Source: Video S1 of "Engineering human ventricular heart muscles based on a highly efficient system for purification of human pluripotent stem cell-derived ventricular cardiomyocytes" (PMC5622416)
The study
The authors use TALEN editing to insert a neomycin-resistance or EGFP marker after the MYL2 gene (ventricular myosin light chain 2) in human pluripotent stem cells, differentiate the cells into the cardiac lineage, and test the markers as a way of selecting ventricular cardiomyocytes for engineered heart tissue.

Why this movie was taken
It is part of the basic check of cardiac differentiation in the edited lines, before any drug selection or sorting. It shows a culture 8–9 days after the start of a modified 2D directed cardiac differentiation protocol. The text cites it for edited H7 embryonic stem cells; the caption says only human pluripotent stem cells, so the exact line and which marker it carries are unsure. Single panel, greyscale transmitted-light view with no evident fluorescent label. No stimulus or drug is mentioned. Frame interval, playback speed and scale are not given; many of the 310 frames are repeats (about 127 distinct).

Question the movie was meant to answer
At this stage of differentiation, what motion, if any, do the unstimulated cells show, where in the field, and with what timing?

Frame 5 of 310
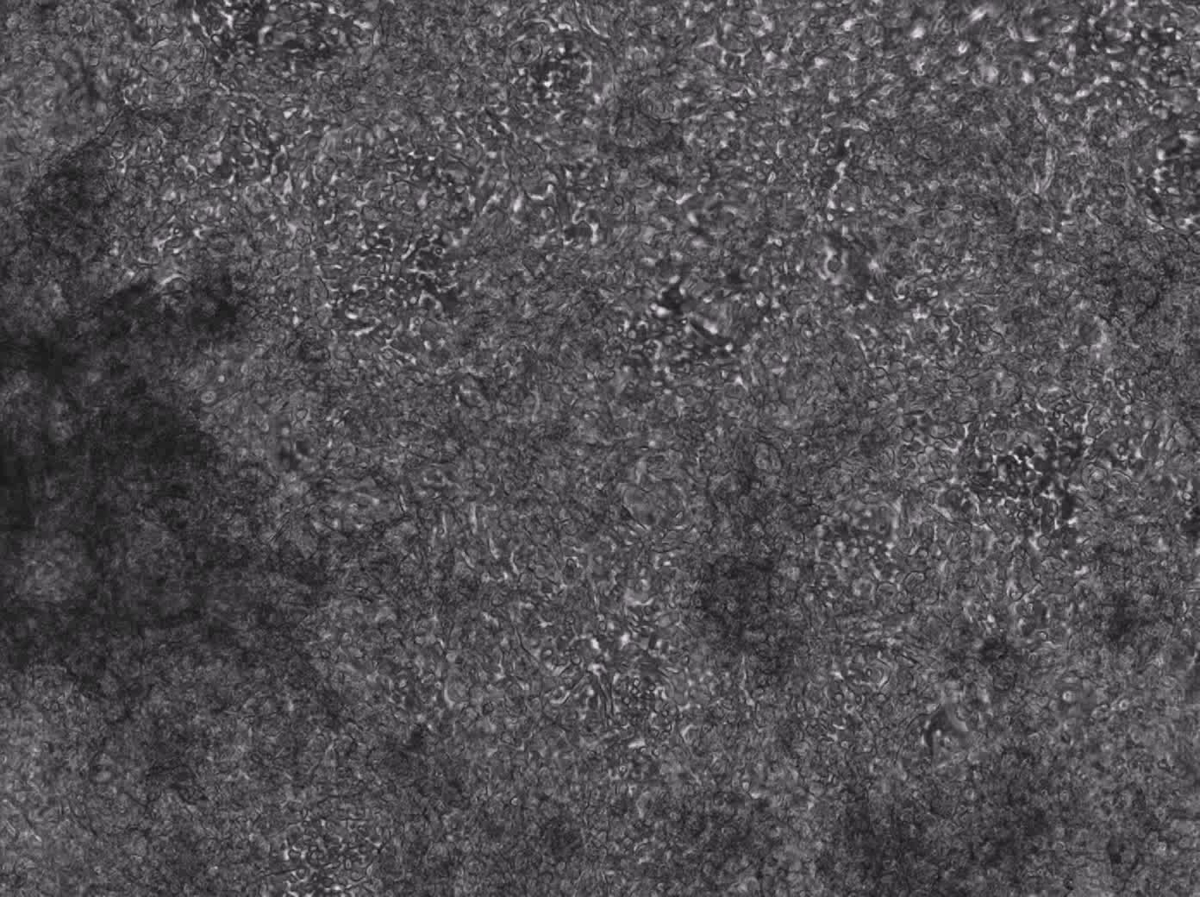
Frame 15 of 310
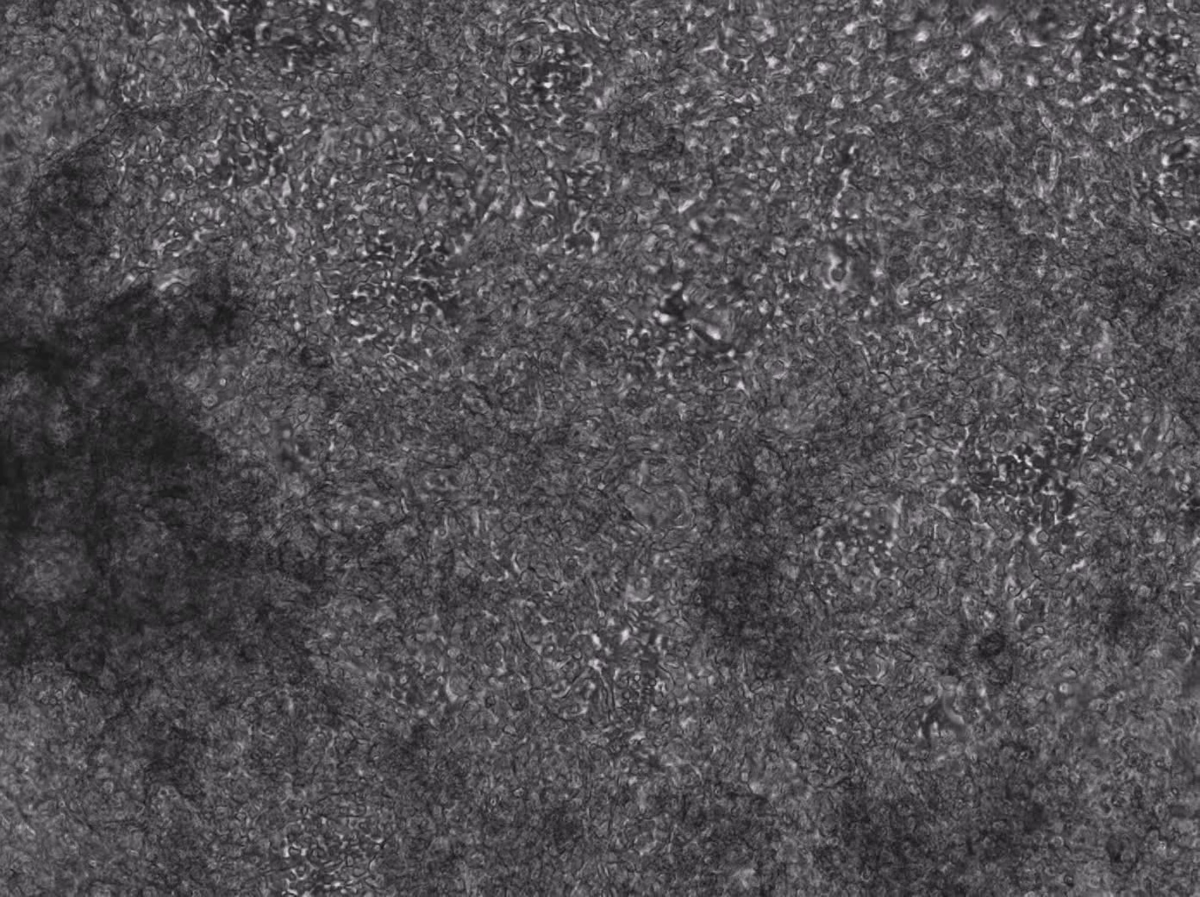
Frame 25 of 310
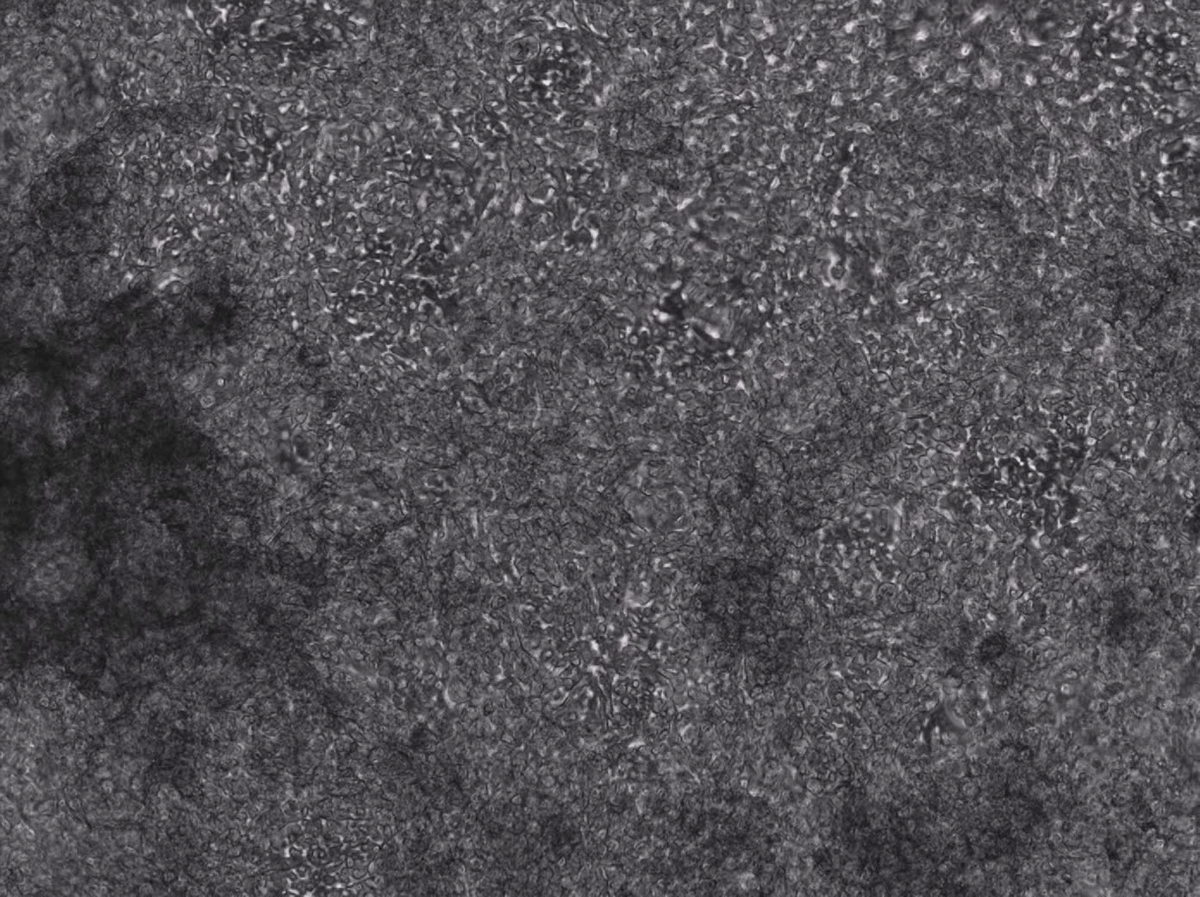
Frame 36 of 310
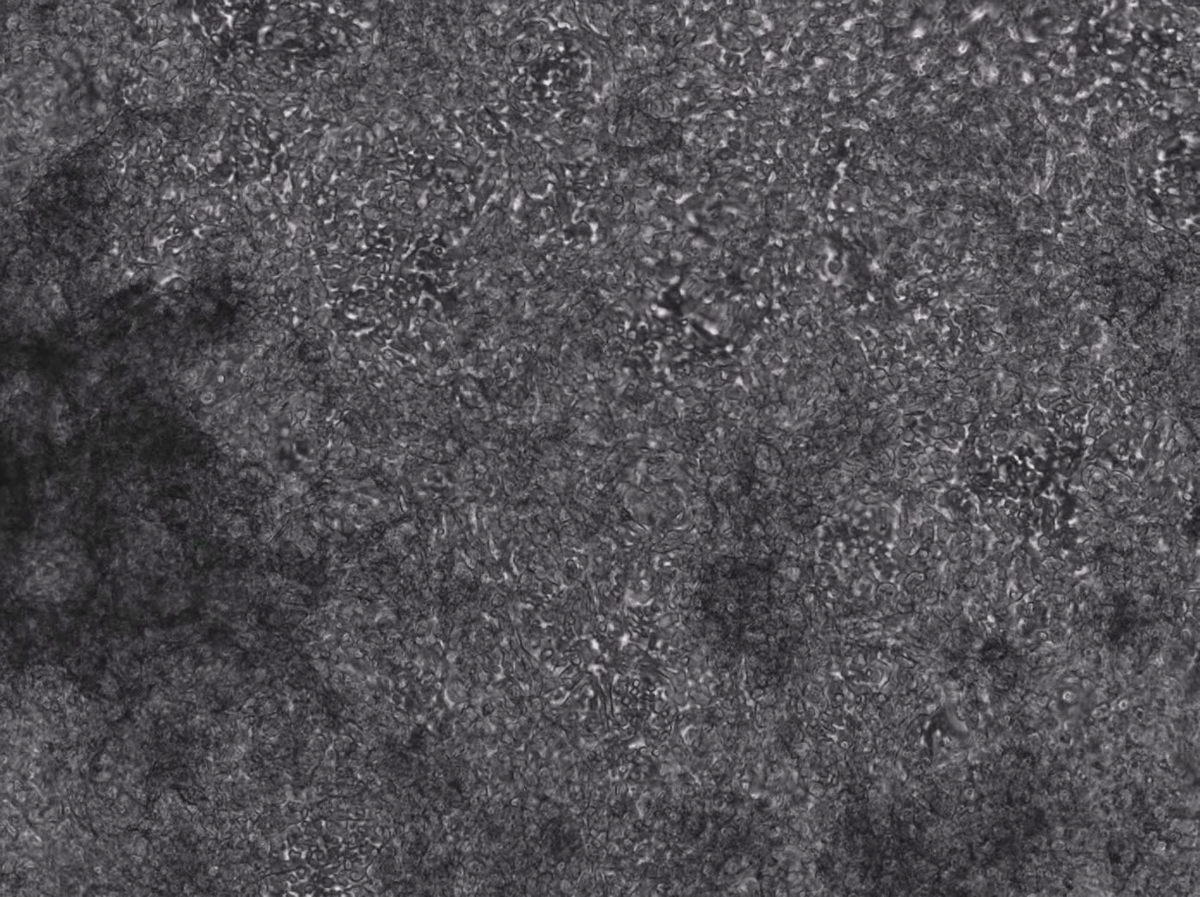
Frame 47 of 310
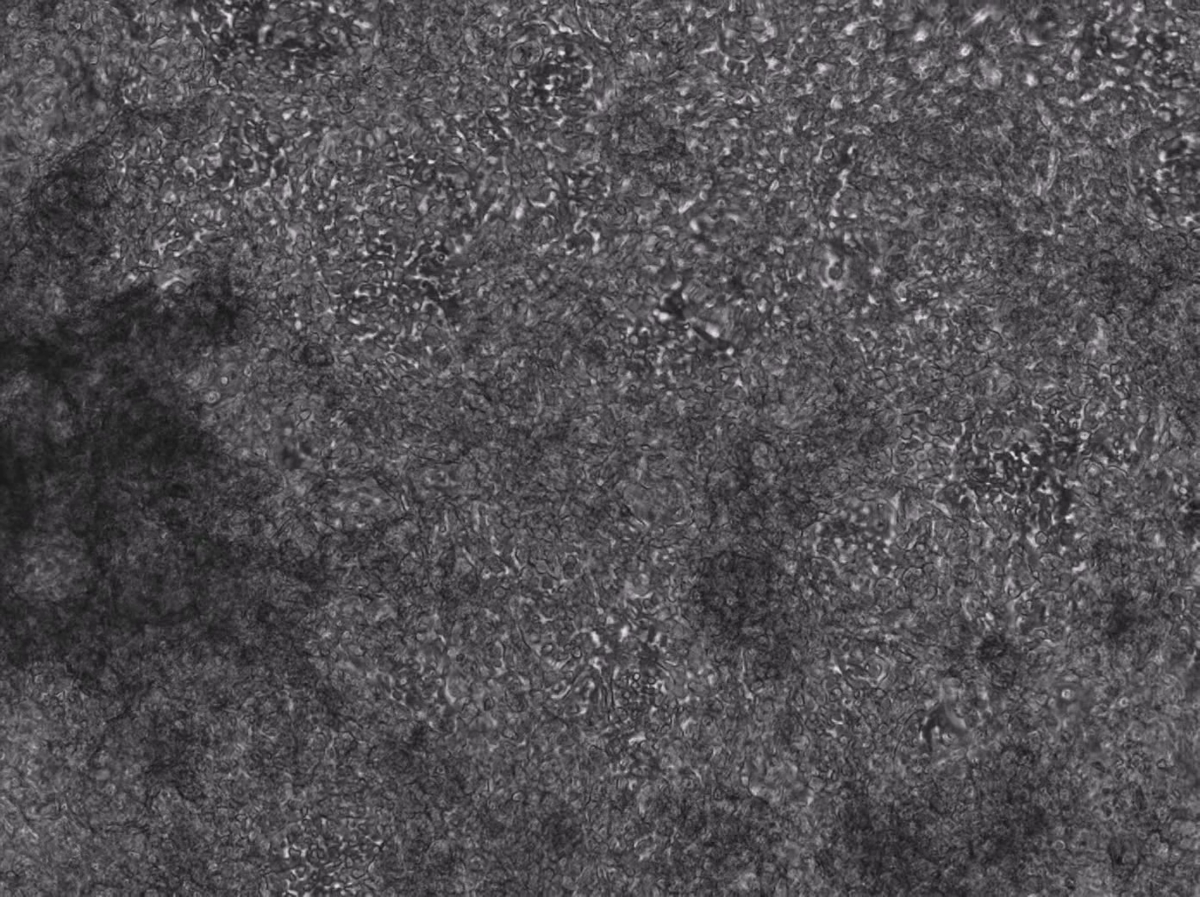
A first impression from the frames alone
The contraction wave is so slow relative to the beat that one wavelength is about the size of the field. Seen: the upper and lower sheet are out of step in every cycle. The zone of shortening takes about 24 frames to cross four-fifths of the field height in the middle third and about 36 on the left, against a cycle of about 40 frames. From those values, the distance between successive waves is about 1.3 field heights in the middle and about 0.9 on the left. This ratio does not depend on the unknown playback speed, though it needs the scale bar to become a length. Known: electrical waves in well-coupled cardiac sheets usually cross a microscope field in a small fraction of a beat, so contraction looks almost simultaneous. Inference: at day 8-9 the layer is probably weakly excitable, sparsely coupled by gap junctions, diluted with non-muscle cells, or led by slow upstrokes with little sodium current. A slow mechanical delay on top of faster excitation is also possible. The background expects beating, not a resolvable travelling wave.

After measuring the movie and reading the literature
Slow contraction wave crosses young human heart-cell sheet
In one filmed sheet of human heart muscle cells that had just started to beat, each contraction moved from top to bottom so slowly that the top was well into the next beat, or starting it, by the time the bottom contracted.

No electrical or calcium signal, scale, frame rate or second culture is available, so slow excitation and its cause cannot be tested here. What can be tested is motion, and there the first reader was right.

The culture is a human heart-cell sheet at the onset of beating. Contraction enters at the upper left and passes down the field as a band of local shortening. In one field, 16 of 16 fully sampled fronts ran downward, with 104 of 104 band-to-band steps later. I measured local area change; patches shorten sharply, lengthen slowly and share a period of 40.45 file frames. A front takes 24 frames over 0.8 of the field height in the middle, 23 on the right and 38-39 on the left. Wavelength is 1.4, 1.4 and 0.85 field heights. An apparent pause at frames 178-230 is dropped images.

Frame differences give similar first-harmonic lags, though their peak timing is not monotonic and fits are weaker. Injected synchronous motion gives two opposite phases, no graded delay; an injected travelling wave is recovered only roughly. In Video S2, replated and drug-selected, 3 of 3 beats start within about 2.5 frames across 49-50 tiles. Its strain timing is broader, and it differs in age and plating, so it checks the method, not maturation.

Is the sheet merely dragged? Simple viscous drag predicts that amplitude falls to 2% or less along the path. Observed bottom/top ratios are 1.21 in the middle, 0.41 on the left and 2.72 on the right. Shortening therefore appears locally generated, although it does weaken on the left. Slow excitation is the likeliest trigger. Phase-locked pacemakers and graded excitation-contraction delays remain open; no rotor lies in view.

From apparent nuclear size I infer a wavelength near 1.2 mm, at least twofold uncertain: about 0.9 mm/s at an assumed 30 frames per second, and near 5 mm/s even for an implausibly fast beat. The nearest opened paper gives 35 mm/s at day 18 and 120 mm/s at day 28. A slow mouse atrial line runs at 41 mm/s. Contraction order can differ from electrical order in such sheets.

The source paper, in its Methods and the figures I viewed, reports only that beating starts at day 8 or 9. Slow, age-dependent conduction is known; what remains is one early case with a wavelength about the size of the field. Calcium or voltage imaging with contraction blocked, at known scale and frame rate, in several cultures from day 8, would decide.

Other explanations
1) Mechanical delay on faster excitation, or local differences in excitation-contraction interval: about 12%. For: PMC7511828 shows contraction order can differ from electrical order. Against: top-to-bottom delay of 0.64-1.13 cycle and no exp(-lag) decay. Simple drag is excluded; graded intervals are not.
2) Phase-locked local pacemakers (phase wave): about 11%. For: young cells are automatic, order is smooth and periodic, and neither the drag test nor front counts speak against it. Against: sharp front with one early corner. Needs pacing or a cut; not run.
3) Re-entry outside the field as source: compatible with the main explanation, untested. For: slow waves make small circuits possible. Against: no phase singularity in view.
4) Artefact of dropped frames, drift, focus or flow method: about 2%. Against: drops act on the whole image; whole-field shift 0.23-0.35 px; frame differences give like lags; zero-lag injection gives only two opposite phases; S2 is near-synchronous.

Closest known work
Nearest, opened in passages: PMC5339708, hESC-cardiomyocyte sheets on electrodes, about 35 mm/s at day 18 rising to 120 mm/s at day 28. Same: 2D human sheet, slow conduction that rises with age. Differs: electrical, later, and faster than inferred here. Left as new: only the day 8-9 contraction wavelength of 0.85-1.4 field heights in one field, and an uncertain inferred speed of a few mm/s or less.
PMC7511828 (opened in passages): contraction motion plus field potential in hiPSC-CM sheets; same method idea; movement there is described as synchronous, and contraction order need not match electrical order.
PMC6004038 (opened in passages): HL1-6 mouse atrial line conducts at about 41 mm/s and shows microscopic re-entry; known slow conduction, still faster than inferred here.
PMC7070090 (opened in passages): re-entrant waves in hiPSC-CM rings; matters for rival 3; no speed found in the passages returned.
PMC5059139 and PMC7031392: not opened, abstracts only. Seven searches found no day 8-9 contraction-wave measurement; they cover only open titles and abstracts.

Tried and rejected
Rotor in the field: no phase singularity. Pause or splice at 178-230: dropped frames. Drift: 0.23-0.35 px. Synchronous see-saw: injection gives two phases only. Simple viscous drag from the top: predicted decay absent. My earlier wording that shortening is undiminished was wrong for the left, where it falls by 59%; withdrawn. Peak-motion phases: not monotonic, mix shortening with recovery, so not used for timing. First map attempt failed on an array-shape error, rerun. Frame rate and scale could not be recovered.

